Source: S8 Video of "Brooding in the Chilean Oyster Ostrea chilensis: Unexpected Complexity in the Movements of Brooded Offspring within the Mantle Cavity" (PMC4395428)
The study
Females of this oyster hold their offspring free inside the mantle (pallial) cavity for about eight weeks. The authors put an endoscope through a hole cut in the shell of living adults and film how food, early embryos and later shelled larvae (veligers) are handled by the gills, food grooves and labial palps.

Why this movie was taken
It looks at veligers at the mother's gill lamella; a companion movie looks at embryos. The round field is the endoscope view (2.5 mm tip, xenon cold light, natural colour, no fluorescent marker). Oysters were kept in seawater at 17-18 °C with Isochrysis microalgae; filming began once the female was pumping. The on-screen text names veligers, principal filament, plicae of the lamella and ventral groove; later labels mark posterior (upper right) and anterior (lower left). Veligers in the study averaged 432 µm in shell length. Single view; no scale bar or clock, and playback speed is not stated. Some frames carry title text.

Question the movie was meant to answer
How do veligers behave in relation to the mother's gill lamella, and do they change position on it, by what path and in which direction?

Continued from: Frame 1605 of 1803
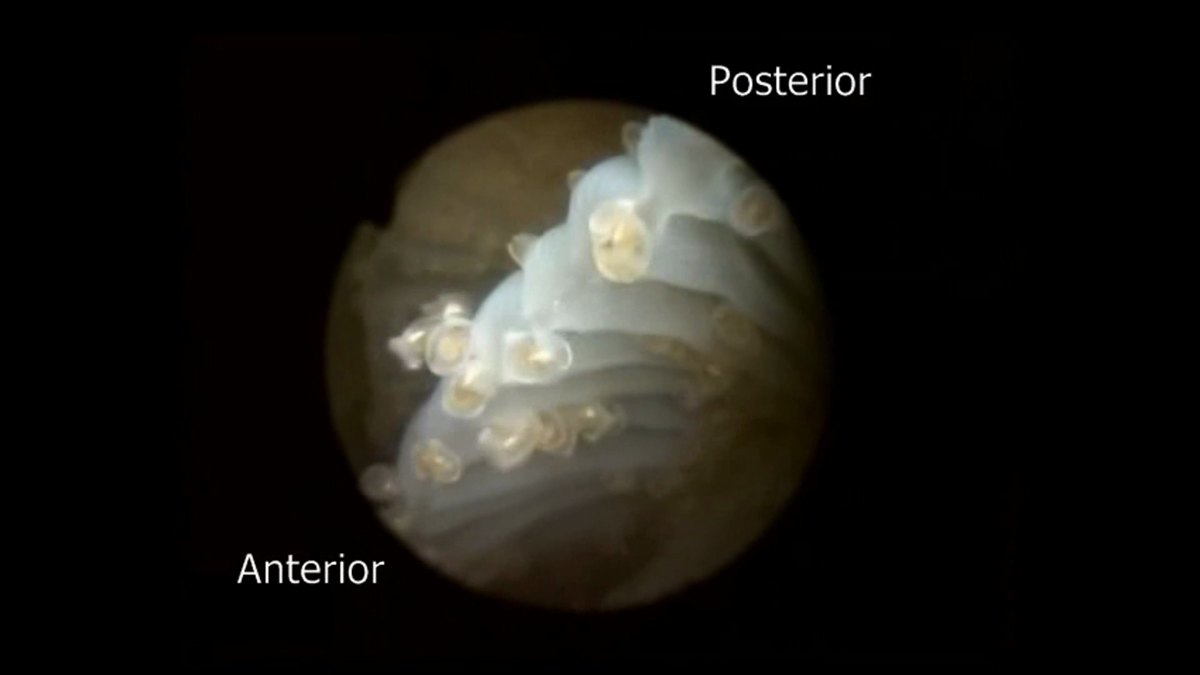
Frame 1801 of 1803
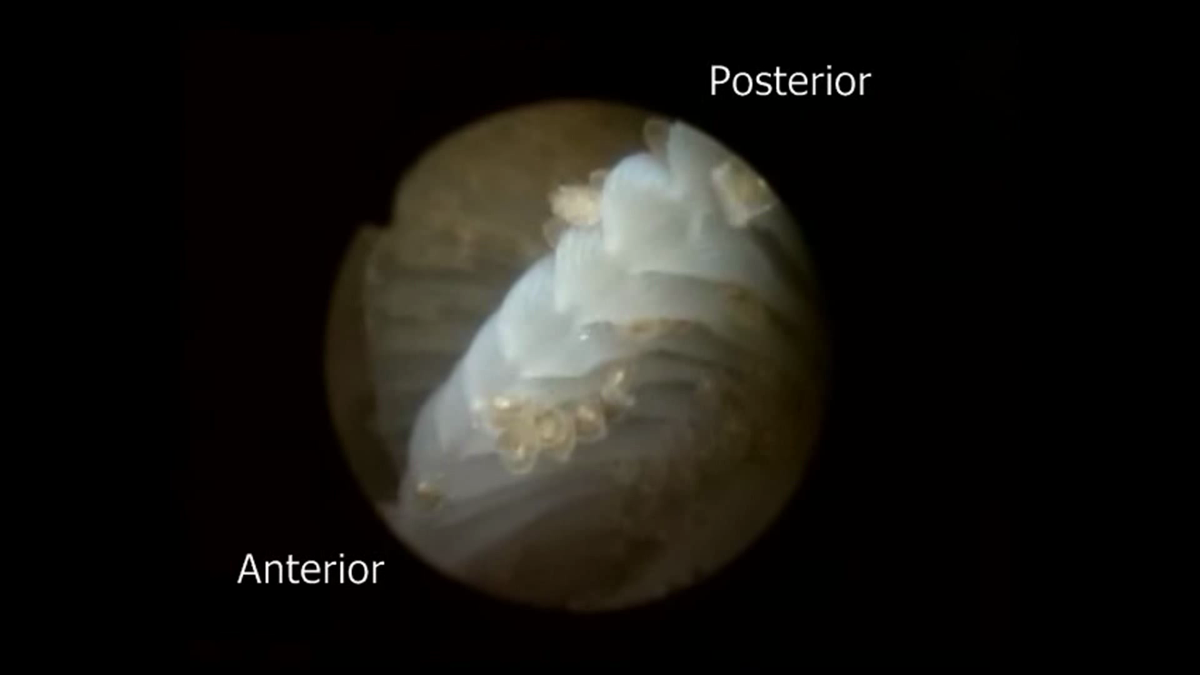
The gill empties its heavy groove procession anteriorly, then returns to sparse delivery. A following veliger and the bright particle behind it keep nearly the same spacing as they run along the groove line, which supports one ciliary-mucus current carrying both. Both appear to slow anteriorly, but the edge curving away from the lens could exaggerate this.

The frilly larvae beside the margin end up going the other way. Two creep anteriorly just outside the edge, then reverse and travel posteriorly together until they disappear. Others come off farther back and also leave posteriorly. A larva high over the anterior plicae later crosses the margin and takes the same outer path, while another turns outward at the edge. Velar swimming may contribute, but a maternal counter-current would explain the shared direction.

On the lamella, veligers arriving from the dorsal side join the stalled chain, which thickens into a compact cluster that barely advances, so slow release and crowding persist. Small lodged marginal larvae remain, and new arrivals appear posteriorly.

Overall, veligers change position mainly from plicae to ventral groove to anterior, but many leave the gill edge and go posteriorly, so the mother's gill and the water beside it move larvae in opposite directions. Their fate at the mother's palps is not shown.

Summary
The brooding oyster's gill carries shelled veligers over the same surface that handles food, while larvae that come off its edge mostly travel the opposite way. Cilia are not resolved, so ciliary-mucus transport is inferred from larvae and particles moving together. Times are frame numbers, because playback speed is unknown. Veligers sat in troughs and at the ventral margin at frame 1. From 45 to 313 some moved ventrally down troughs or obliquely across plicae, then anteriorly along the free edge, while a row in one trough stayed almost still. Throughout, larvae left the margin and moved posteriorly through the pallial water (57-69, 185-197, 265-281, 337-413). A jammed marginal cluster released larvae singly by 537-617. At 693 the view cut, so individuals cannot be followed across it. Afterwards larvae and bright particles ran together along the groove (693-921), a dorsal crowd cleared (921-1377), and traffic peaked by 1605, with more posterior departures (1357-1517, 1629-1777). By 1801 delivery was sparse again, while a stalled chain on the lamella had become a compact cluster.

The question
Yes, veligers change position. The main path on the gill is from the lamella ventrally to the free margin, then anteriorly in or beside the ventral groove. Frames 189-209 and 565-581 show travel along a trough, 281-313 and 693-921 the anterior run, and 1377-1605 repeated traffic. The title's principal-filament route is supported but is not exclusive, because many larvae cross plicae obliquely (105-189, 361-385, 617-653). A second path runs outside the gill edge: more than a score of larvae come free and go posteriorly, several times faster in the image than the groove load. Some stall in troughs or at the margin. The movie answers path and direction clearly, but behaviour only partly: it cannot separate maternal cilia, water flow and velar swimming, and larval fate at the palps is not shown.

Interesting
1. Larvae leaving the edge repeatedly moved posteriorly, against groove traffic (385-401, 585-609, 697-717, 1357-1373, 1685-1717). This could recirculate the brood. I am sure of the direction, not the cause. Captions on companion films of this study name a female counter-current carrying embryos as well as veligers, so swimming may not be needed; yet one loose larva drifted anteriorly (981-1041), as did a few specks farther out (953-957, 1257-1265), so flow is not uniform. Compare live veligers with anaesthetised ones and tracer beads.

2. Some larvae stayed lodged between marginal plicae, or in a trough row, while others streamed past (1-689; 693-1497). Lodging is reversible: one long-lodged larva slipped away at 1501-1513. Retention could slow circulation through the brood or hinder maternal feeding. The stalling is clear; a function is speculative. Measure residence times and local particle capture with and without larvae.

3. Particles and veligers often kept similar spacing in the groove, whereas lamellar larvae moved more slowly (693-1149). One mucus current may carry loads of very different size. I am fairly sure of the shared movement, but it can break: two larvae following a pair of particles turned out of the groove and left posteriorly (1361-1405). Track sized beads and larvae at high speed, with mucus stained.

